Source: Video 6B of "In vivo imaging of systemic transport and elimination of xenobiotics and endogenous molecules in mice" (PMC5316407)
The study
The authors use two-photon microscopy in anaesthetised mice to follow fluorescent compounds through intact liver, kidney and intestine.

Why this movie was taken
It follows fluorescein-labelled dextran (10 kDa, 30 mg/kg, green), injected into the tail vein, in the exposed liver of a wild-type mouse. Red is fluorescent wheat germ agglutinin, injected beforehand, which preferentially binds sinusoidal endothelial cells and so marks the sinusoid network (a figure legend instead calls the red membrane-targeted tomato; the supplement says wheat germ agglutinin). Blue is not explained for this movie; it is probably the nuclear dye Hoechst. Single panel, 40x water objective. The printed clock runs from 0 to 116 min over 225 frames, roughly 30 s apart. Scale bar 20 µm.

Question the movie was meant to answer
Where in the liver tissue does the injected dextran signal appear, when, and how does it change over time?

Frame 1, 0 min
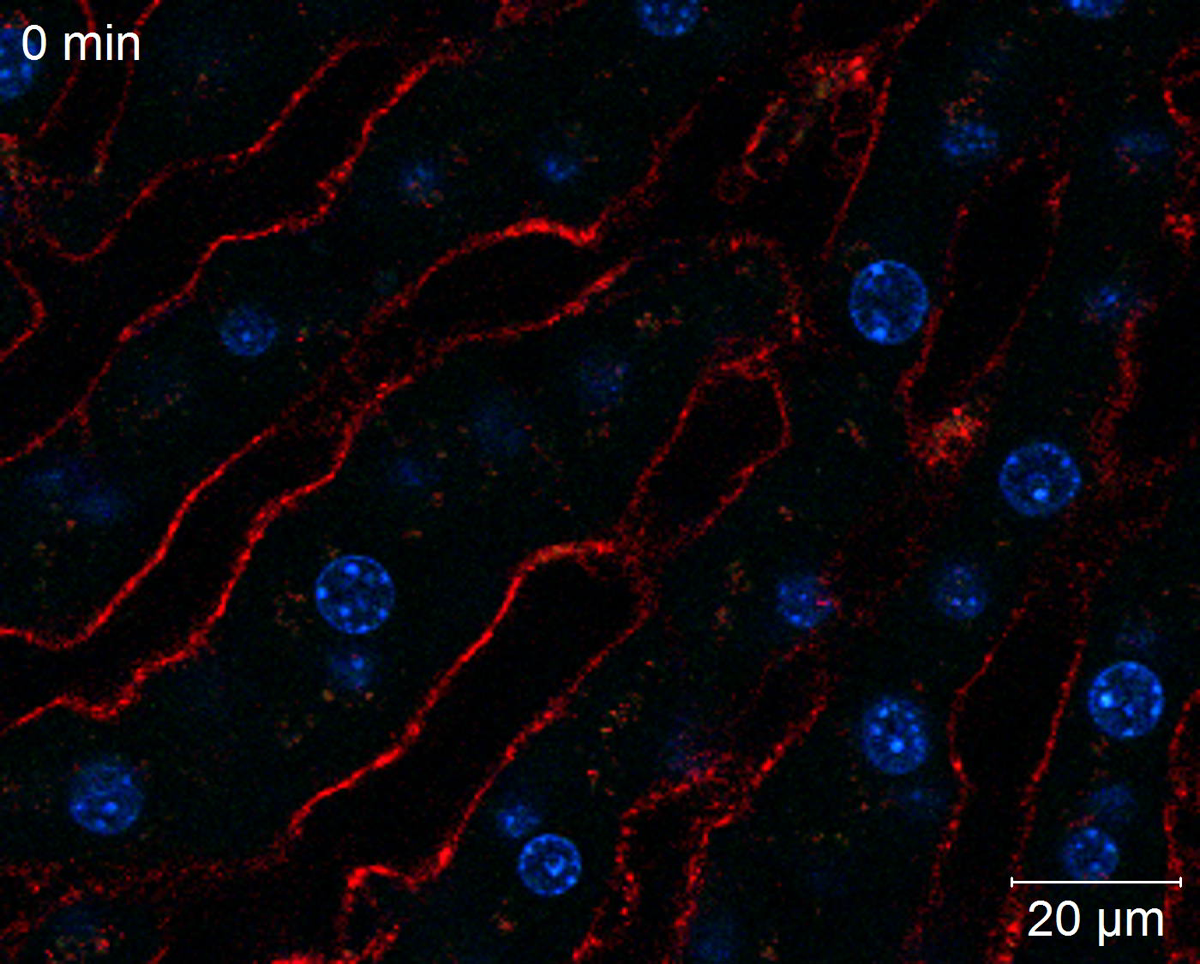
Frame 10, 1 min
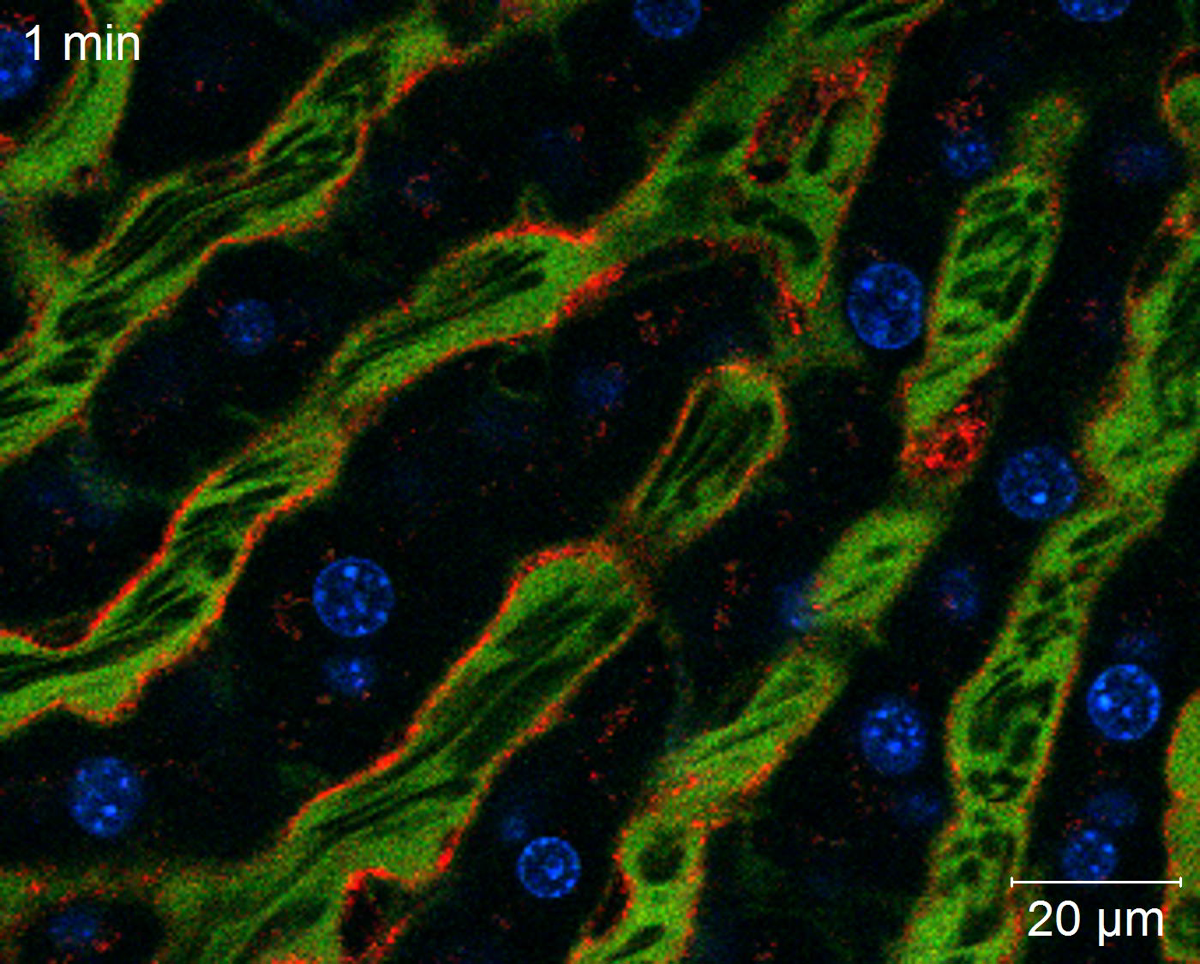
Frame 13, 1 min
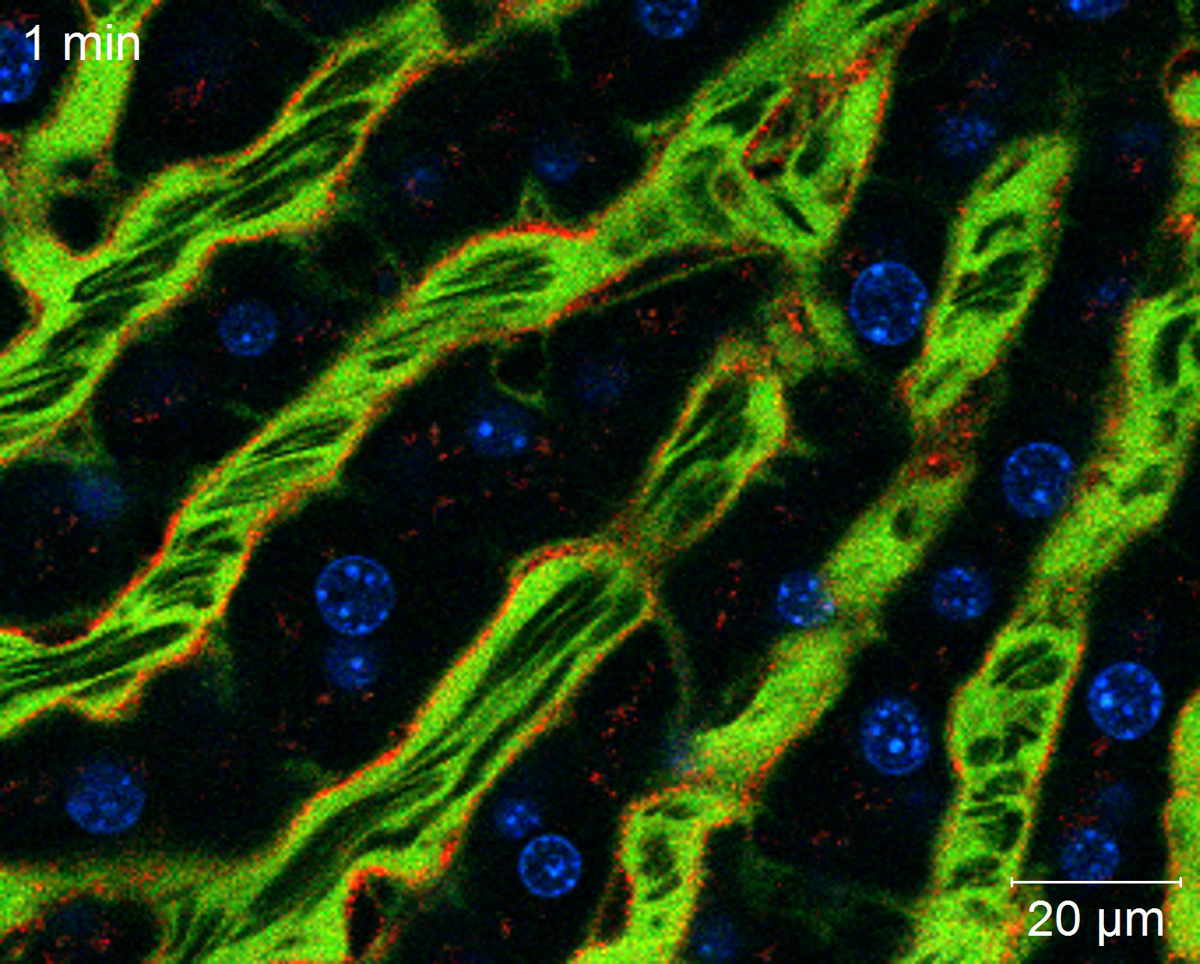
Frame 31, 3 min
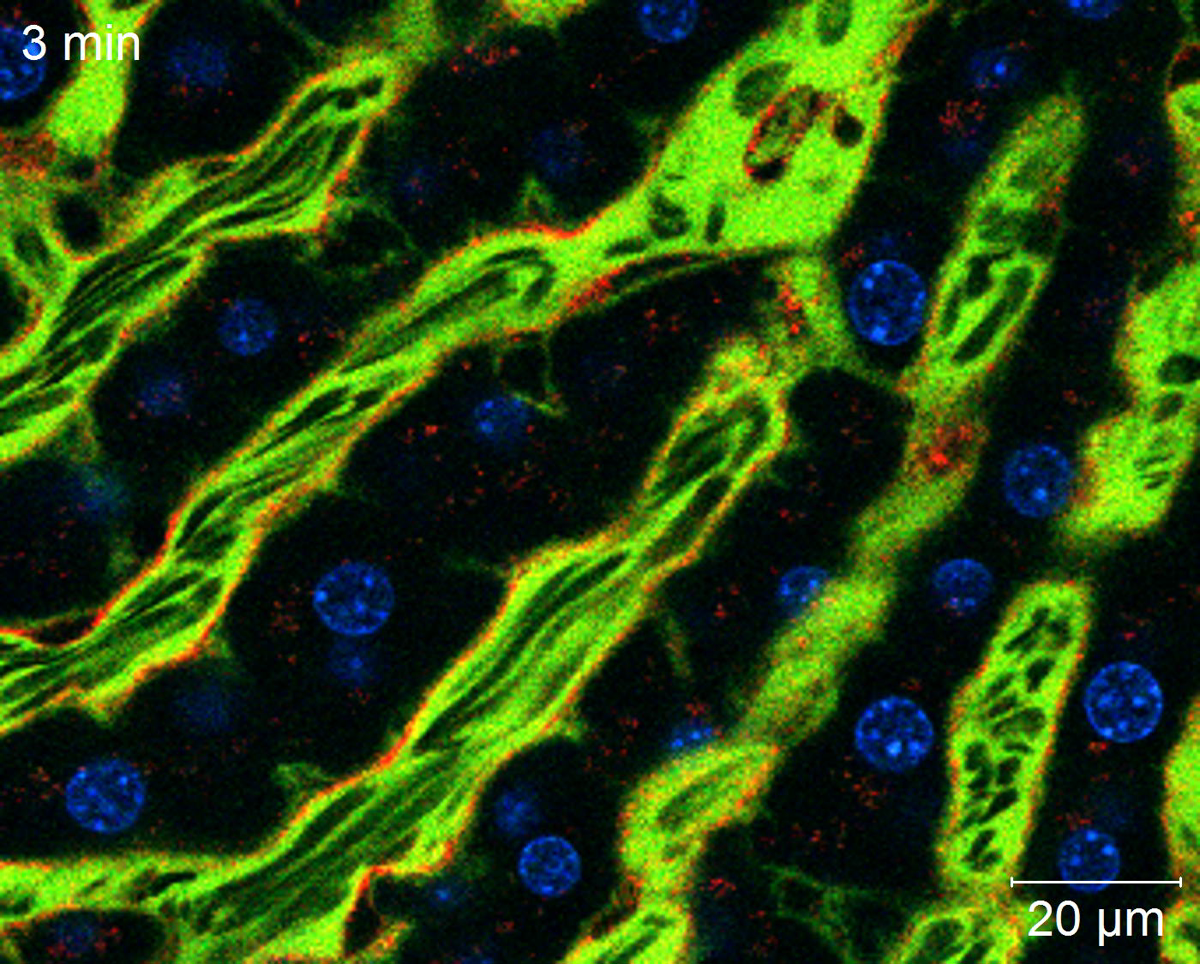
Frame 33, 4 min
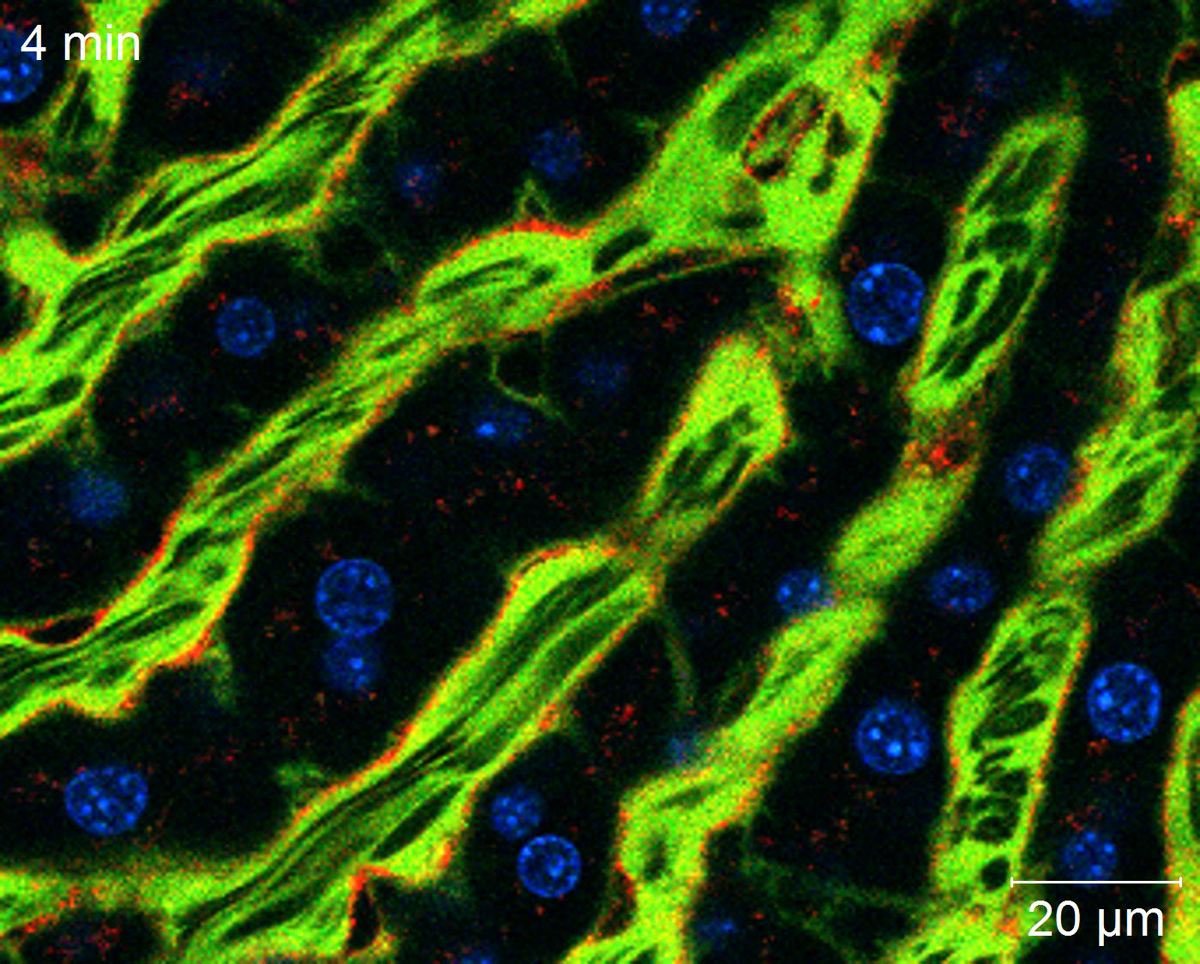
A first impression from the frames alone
Lectin label breaks into puncta on the endothelium while lectin-channel granules multiply in hepatocytes. Seen: walls that are nearly continuous early are beaded by 31-38 min and fragmented by 116 min, while hepatocyte granules become much denser and brighter, mostly in the lectin channel. Known: cells can endocytose surface-bound lectin. Inference: the marker may be an endocytic tracer itself, passing partly from endothelium or the space of Disse into hepatocytes. Another plane imaged at 8 min already held many such granules without repeated exposure, so depth sampling and pre-existing autofluorescence must also be weighed.

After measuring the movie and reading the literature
Blood-vessel dye may also collect in liver cells
In one mouse filmed for two hours, the red lectin meant only to mark liver capillary walls becomes patchier on those walls while red-orange granules inside neighbouring liver cells grow about eightfold in area; cells swallowing the lectin is the likeliest cause, but brightening of the liver's own fluorescence was never ruled out with a control.

The tests that would settle the cause, a liver without lectin, lectin alone, or a lysosome marker, cannot be run on these movies. What follows comes from one recording of one mouse.

The red label is a lectin injected to outline liver sinusoids. It does not look static. In five traced wall stretches, the fraction lying in gaps exceeded its early range in 4 of 5 at 40 min and in 5 of 5 by 115 min, rising on average from 0.13 to 0.33. The change is patchy: bright clumps form while other stretches empty. A displaced plane at 9 min did not raise the gap fraction on average, but it raised profile variation in 3 of 5 stretches, so focus drift may add to the late unevenness.

Meanwhile red-orange granules in hepatocytes grow from 2% to 15.5% of cell area after removing dextran bleed-through. They sit beside bile canaliculi and nuclei, where lysosomes are expected (established knowledge; no marker here). The wider view of the same recording shows a 3.5-fold increase outside the crop.

The uneven frame rate gives the best test. If laser exposure alone made granules glow, growth should follow frames. Between a fast and a slow stretch, per-frame growth differs sixfold, per-minute growth about 1.3-fold. The per-minute rate is not constant throughout, and unshown scans are possible, so photodamage is unlikely rather than excluded. Dextran bleed-through predicts about 15 grey levels of red in granules, against 70 seen.

Lectin uptake and rising autofluorescence remain. Uptake fits the timing and the increasingly shared red-green wall puncta, though bleed-through inflates that correlation. Autofluorescence fits orange granules present from the start. A rough colour fit assigns about half of the gain to lectin and a third to autofluorescence; display clipping and an assumed starting colour make it indicative only.

One measurement goes against the first reader's hand-over from endothelium to hepatocyte: sinusoid-side red barely falls while the total rises by about a quarter. Lectin still in blood, or dim lectin becoming concentrated, could explain this; neither was tested.

The paper presents the lectin as a network marker and plots dextran only; its late still in Fig. 4d contains the change without comment in the passages read. Uptake of injected lectins by sinusoidal endothelium, and possible leakage of this lectin into parenchyma, are described in PMC8584019. The endothelial half is thus a known kind of event. The hepatocyte half is plausible, unproven, and mainly a caution for using this marker in long recordings.

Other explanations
1. Rising autofluorescence of hepatocyte granules (30% as main source). For: orange granules exist at 0 min (green/red 0.24, blue/red 0.13; wall lectin about 0.01) and in the 8-min plane; the colour fit assigns about a third to it; it needs no red loss from walls. Against: if all gained red had that colour, blue gain would be about 11, but is 5.5. No unlabelled control.
2. Laser-induced brightening (10%). For: the same plane is scanned repeatedly. Against: per-frame growth changes 6-fold while per-minute growth changes about 1.3-fold. Unshown scans or delayed photodamage are not excluded.
3. Focus or depth drift (5% for granules, 20% for the late wall gaps). For: late nuclei change, blue correlation falls to 0.70, and profile variation rises in 3 of 5 segments when the plane shifts. Against: gap fraction and granule area (2.2-3.0%) are not strongly raised in the displaced planes at 8-9 min, and granule growth is steady long before the drift.
4. Dextran bleed-through (under 5% as main source): too weak, though it explains red in bright canaliculi.
5. Membrane tomato instead of lectin (5%), as the Fig. 4 legend says. Against: red is confined to sinusoid walls and granules, without the hepatocyte borders of the tomato mouse.

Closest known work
PMC8584019 (opened at matching passages) is nearest. Same: it cites Nakamura-Ishizu 2008 (not opened) for liver sinusoidal endothelium taking up injected lectins into vesicles in vivo, abolished after fixation, and suggests perfused wheat germ agglutinin may leak through fenestrae into liver parenchyma. Differs: fixed tissue, no time course, no hepatocyte granules. Left as new: the live two-hour time course, and growing red granules in hepatocytes whose lectin content is inferred.
PMC5316407 (source, opened): same recording, dextran vesicles only.
PMC7396565 and PMC10619817 (abstracts only): high endocytic capacity of sinusoidal endothelium, no wheat germ lectin.
PMC11999924 (abstract only): liver autofluorescence from lipofuscin and vitamin A, the main rival.
Ten searches found no live time course of lectin from sinusoid to hepatocyte; older electron microscopy of lectin conjugates may lie outside this library.

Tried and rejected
Raw red channel: dextran bleeds into it strongly. A granule mask fixed at 84 min biased values to peak at 84 min, so per-frame area is quoted. Wall-to-hepatocyte red balance did not close: a result against simple hand-over. Profile variation alone was not relied on because it is focus-sensitive. Slopes in the 0.7-min burst disagreed between regions and were not used. One script returned nothing and was rerun as a check. TMRE and tomato movies were rejected as autofluorescence controls. Photodamage as the whole cause does not fit the time-versus-frame test.

